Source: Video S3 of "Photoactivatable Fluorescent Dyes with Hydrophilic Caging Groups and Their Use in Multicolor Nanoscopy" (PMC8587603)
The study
The authors make fluorescent dyes carrying water-soluble caging groups that UV light removes, and test them as labels in fixed and living cells and in several super-resolution methods.

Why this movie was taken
It tests local uncaging under the microscope. Living human U2OS cells, transfected with Tomm20-HT7-T2A-EGFP (Tomm20 fused to HaloTag7, with EGFP made from the same plasmid), sit in medium with 500 nM HCage 580-Halo. The caged ligand is designed to stay outside cells; UV converts it to 580CP-Halo, a known membrane-permeant, fluorogenic HaloTag ligand. Several spots of about 4 µm² close to the cell membrane are UV-irradiated. The text available does not give the colour key; blue is probably EGFP and green probably the uncaged dye. The irradiated spots are not marked in the frames shown. Single panel; the printed clock runs from -20 to 300 s over 17 frames, so about 20 s apart; zero is probably the UV irradiation. Scale bar 20 µm.

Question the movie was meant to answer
After local UV irradiation of the medium, does the labelling of the cell change, and if so where and how fast?

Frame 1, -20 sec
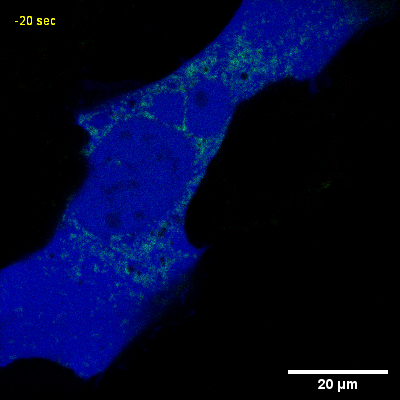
This U2OS cell carries a covalent capture site on its mitochondria. Tomm20 anchors HaloTag7 in the outer mitochondrial membrane with the tag facing the cytosol, where it bonds irreversibly to chloroalkane ligands. The T2A sequence makes the ribosome release EGFP as a separate protein, so EGFP reports expression rather than mitochondrial position. It fills cytosol and nucleus alike, being small enough to pass nuclear pores, and is reduced in nucleoli and excluded from small round bodies, probably vesicles or lipid droplets. One large nucleus lies beside a smaller nucleus-like compartment with its own nucleolus, and perhaps a third, so the cell is probably multinucleated or has a lobed nucleus.

The hydrophilic cages should hold the ligand in the medium. UV should release 580CP-Halo, which can cross the plasma membrane, react with HaloTag and brighten; the test is whether mitochondria near the uncaging sites label first.

Before UV, the probable dye channel already shows granular mitochondria around and between the nuclear compartments, with roughly even strength on all sides and a fainter diffuse signal in the nuclei. The granules sit where EGFP is weakest, as expected for organelles that exclude it, so EGFP bleed-through is unlikely. HaloTag bound to traces of already uncaged dye is the likeliest source; entry of caged ligand is possible. How many binding sites are occupied cannot be told from this image.

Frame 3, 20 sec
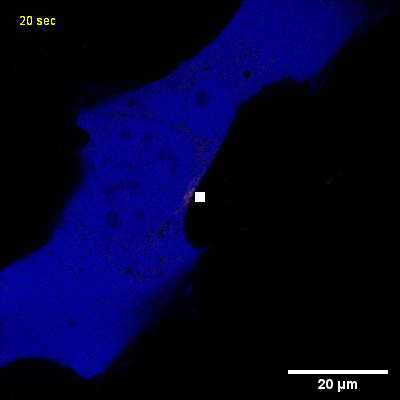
Mitochondria beside one uncaging site have begun capturing freshly released dye. The newly marked square measures about 4 µm², so it is probably the irradiated spot, just outside the plasma membrane. Each composite pairs the dye image matching the printed time with the next one, so apparent label at zero belongs to 20 s. In the thin cytoplasmic strip between membrane and large nucleus, label sits at baseline at zero and is about ten times higher by 20 s. Within 5 µm of the spot it averages three to four times the label at 5-10 µm. Free small dyes cross a cell within seconds, so this gradient suggests that 580CP-Halo enters nearby and the dense Tomm20-HaloTag sites trap it before it spreads, while dye in the medium is diluted. Photoconverted EGFP is less likely, since soluble protein would disperse.

The earlier mitochondrial signal fell cell-wide about 14-fold between -20 s and zero, while EGFP fell only about 2%. Covalently bound dye would not wash off so fast. The mitochondria lost proportionally more than the nuclei, which favours bleaching of earlier label, perhaps deliberate, over a simple change of dye-imaging settings, but neither is shown. The low image at zero is therefore the baseline for this response.

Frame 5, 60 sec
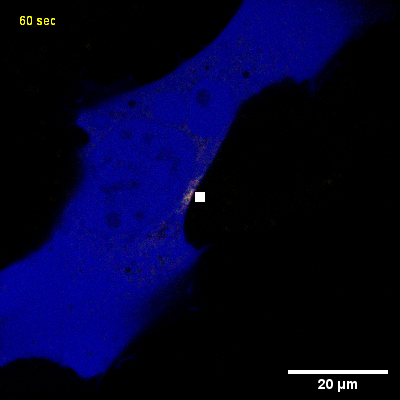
Mitochondria next to the uncaging site keep accumulating dye, as the label in the thin strip between membrane and large nucleus rises by nearly equal amounts at each 20 s step, more than doubling between 20 and 60 s while staying steeply localized. A single burst of free dye from so small a volume should disperse within seconds, and most rhodamine-type ligands react with HaloTag7 very fast (10^6 to 10^9 per molar per second, PMC8388125), so a rise this long and even probably means UV is repeated or dye is released slowly from membranes.

Fainter granular label also strengthens in the perinuclear cytoplasm below the large nucleus and in the cleft toward the smaller one, roughly 10 µm or more away. Some dye probably escapes the nearest Tomm20-HaloTag sites and is caught farther on.

The nuclei gain a dim, diffuse dye signal, with no granules and no near-to-far gradient across the large nucleus. It could be free dye, dye on a soluble HaloTag fraction, or light from mitochondria above and below. The cell edge beside the site holds its shape and small excluded bodies keep shifting, so the cell shows no obvious damage.

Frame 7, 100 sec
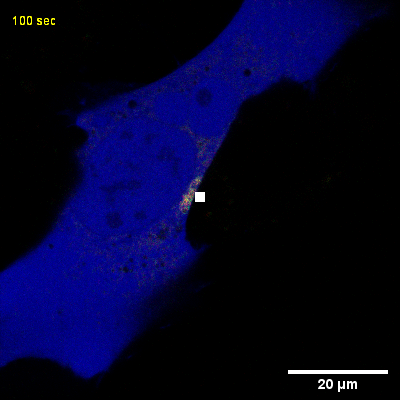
Mitochondria across much of the cell are now capturing dye, while those beside the uncaging site keep the lead. In the strip next to the large nucleus, labelled Tomm20-HaloTag grows brighter and fills more of the strip through 80 and 100 s, so binding sites there are not obviously saturated and dye is still arriving. This fits repeated or prolonged release better than one brief burst.

Granular label strengthens below the large nucleus and in the cleft between nuclei. It also appears faintly on the far side of the large nucleus and in the cytoplasm beyond the smaller one, roughly 25-30 µm from the site, where average signal is now about three times its value at zero. Label rising on several sides at once suggests that free dye travels, either through the cytosol or around the cell in the medium; mitochondrial movement or Tomm20 diffusion along the network would probably be too slow. The nuclei also brighten evenly, without granules, to almost half the level of the mitochondria below the large nucleus. The broad lower lamella remains the dimmest part, probably because mitochondria are sparse there.

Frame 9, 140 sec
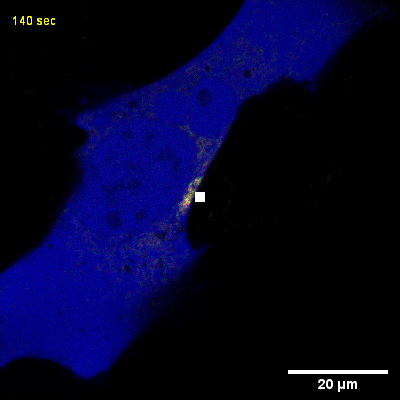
The cell's mitochondria continue to collect 580CP-Halo, and the distant ones add label without erasing the lead of those beside the uncaging site. Labelled Tomm20-HaloTag in the strip next to the large nucleus brightens modestly by 120 s and then holds to 140 s. Over the same steps, granular label becomes clearer in the cleft between the nuclei, in the cytoplasm beyond the smaller one, and around the lower border of the large nucleus toward its far side; below the large nucleus it gains about 30%.

The near-to-far gradient survives because covalent capture keeps dye from leaving the first mitochondria it meets; distant label must come from molecules that escaped them or arrived through the medium. These frames do not separate the two routes.

The dim nuclear signal keeps rising as EGFP stays nearly constant, so it is not EGFP bleed-through. It is even across the nucleoplasm and lower in the nucleoli, much as EGFP is. That suggests that some dye sits inside the nucleus, free or on a soluble HaloTag fraction, rather than only out-of-focus mitochondrial light. The lamella stays dimmest, as expected if most HaloTag is on mitochondria clustered around the nuclei.

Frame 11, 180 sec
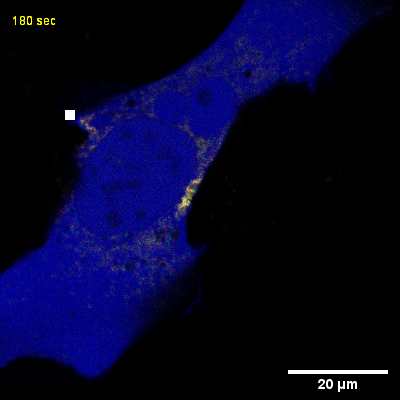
Mitochondria on the opposite side of the large nucleus now capture dye rapidly because the uncaging site has moved there. The mark lies just outside a pointed corner of the cell from 160 s. The mitochondria in that corner are still only faintly labelled at 160 s, and their label rises nearly fourfold by 180 s, standing out as threads along the concave edge. This repeats the first response about 30 µm away, so proximity to released dye, rather than something special about the first strip, best explains which mitochondria lead.

Mitochondria far from the new site also gain in the same step. Label below the large nucleus, along the upper margin and in the upper arm rises by roughly half, as does the diffuse nuclear signal, while the already bright first strip gains only about 8%. A change in display would have raised the strip too, so more dye probably reached the whole cell, either because this site lets more escape into the medium or because the pause while the site was moved was longer than one step.

The first strip stays bright after its mark is gone, as expected if 580CP-Halo is bound covalently to Tomm20-HaloTag. The mark's move supports repeated UV at each site in turn.

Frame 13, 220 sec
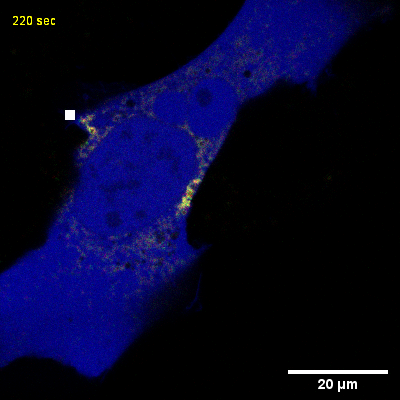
The mitochondria in the pointed corner keep capturing dye while UV presumably continues beside them. Tomm20-HaloTag label there rises by about half through 200 and 220 s, and it becomes clearer down the concave edge and along the neighbouring border of the large nucleus. The organelles closest to the source still lead, as they did at the first site.

The first strip, now about 30 µm from the active site, gains only about 6% over these two steps, roughly a quarter of its pace while it was irradiated beside. This fits covalent retention after its nearby supply ended; the display is not at its limit there, although partly filled binding sites could also slow the gain. Either way, the label has not visibly spread away from those mitochondria, so movement of already labelled Tomm20 contributes little on this timescale.

Mitochondria below the large nucleus gain label modestly, so the cell-wide jump of the previous step has not continued. Some free 580CP-Halo probably still reaches them, through cytosol or medium. EGFP is well retained and the cell outline is stable, giving no sign of membrane rupture from the UV.

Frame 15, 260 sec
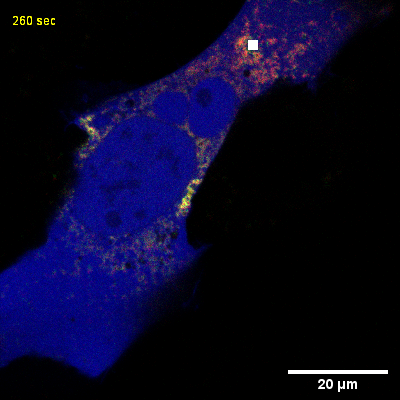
Mitochondria in the upper arm of the cell now capture dye quickly, because the uncaging site has moved a third time. The mark now lies over the cell rather than outside its edge, so UV probably frees 580CP-Halo in the medium above the arm, and dye enters through the broad upper membrane. At 240 s, when the mark appears, the arm's label is unchanged; by 260 s it has about doubled and resolves into bright threads. The gain reaches about 15 µm from the mark and weakens along the upper margin past the smaller nuclei.

That spread argues against uncaging of ligand already bound to HaloTag, which should light mainly the irradiated spot. The mitochondrial pattern favours dye over converted EGFP.

EGFP in the arm falls by nearly a fifth between 240 and 260 s, most strongly near the mark and hardly at all in the far half of the cell. Nothing comparable occurred beside the first site, where the mark lay outside the cell, so bleaching by UV passing through the arm is the likeliest cause. The outline holds. The two earlier sites keep their label, and mitochondria below the large nucleus change little.

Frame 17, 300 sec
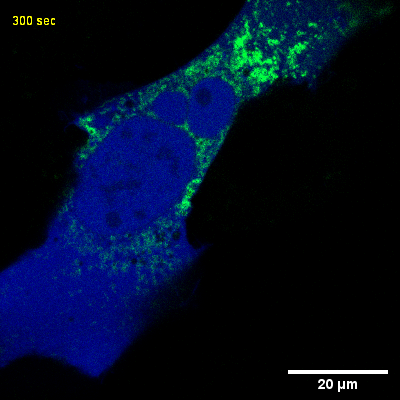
Mitochondria in the upper arm capture a large amount of 580CP-Halo and are now the most strongly labelled in the cell. Their label doubles from 260 to 280 s and rises by a further three quarters by 300 s, when the mark is gone. Releasing dye over the cell, with broad membrane and many mitochondria below, probably explains why this response exceeds the earlier two. Label also strengthens along the upper margin and in the cytoplasm beside the smaller nuclei, while the granular network below the large nucleus gains about half and stays weaker, so escape is again graded by distance. The two earlier sites not only keep their label but gain about a fifth to a third more, which shows that their binding sites were not full.

The cytosolic EGFP in the arm is now about a third below its 240 s level, grading smoothly back to nearly normal in the far cytoplasm. The nuclei keep theirs and stand out, as expected if UV bleaches cytosolic EGFP and exchange through nuclear pores is slow. The diffuse nuclear dye signal rises at the same time.

Local UV thus changes labelling within about 20 s, nearest mitochondria first, and the three sites keep their label. The outline remains essentially intact.

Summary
The U2OS cell's mitochondria capture locally released dye. Tomm20 displays HaloTag7 on their outer membrane; caged ligand should stay in the medium until UV makes permeant 580CP-Halo, which enters, brightens and binds covalently. From zero the mark lies just outside the thin strip beside the large nucleus, whose mitochondria label first, from baseline at zero to about ten times that by 20 s; weaker label rises around the nuclei. From 160 to 220 s the mark lies outside the opposite corner, where mitochondria light up by 180 s while the first strip keeps its label; distant mitochondria gain about half in the same step. From 240 to 280 s it lies over the upper arm, whose mitochondria become the brightest by 300 s. The nuclei gain a dim, diffuse signal. Probably most dye is trapped near its entry point and some reaches the whole cell. The outline stays essentially intact, though EGFP dims in the arm. A mitochondrial signal at -20 s drops about 14-fold by zero, perhaps by bleaching.

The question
Yes: local UV changes labelling, nearest mitochondria first. At each new site label is near its previous level when the mark appears and clearly higher 20 s later: about tenfold in the strip, nearly fourfold in the corner, twofold in the arm. The strip then grows for over a minute. The leading label follows the mark each time. Confinement is incomplete, since distant mitochondria also label.

The movie answers where clearly and how fast only partly, because sampling is every 20 s and UV dosing is unstated. Each composite shows one dye image together with the following one, so the two dye colours are before and after views of one signal, not two labels. The -20 s signal means some sites may already have been occupied, and no cell without HaloTag or without caged ligand is shown.

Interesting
1. Mitochondria 25-30 µm from the first site gain label by 100-140 s. Dye may cross the cytosol or travel around the cell in medium. In a companion movie of vimentin-HaloTag cells, one spot between cells labels cells on both sides and apparently separate cells farther away, so travel through medium is probably part of it. Perfusing the medium during uncaging would test this.

2. EGFP falls by about a third in the upper arm around the third site but not around the first, where the mark lay outside the cell, and the nuclei keep theirs. I am sure of the dimming; bleaching by UV is likely. Soluble EGFP should mix again, so repeated UV and slow exchange along the arm probably keep the gradient; a focus change or UV stress are less likely. UV without ligand, recovery imaging and a viability dye would test this.

3. The nuclei carry a dye signal that rises about twelvefold from zero to 300 s, even across the nucleoplasm and about 20% lower in nucleoli, as for EGFP. It cannot be EGFP bleed-through, since EGFP does not rise. A soluble HaloTag fraction or free dye inside the nucleus is my guess. Washing out free dye, or bleaching a nuclear spot and watching recovery, would separate these.

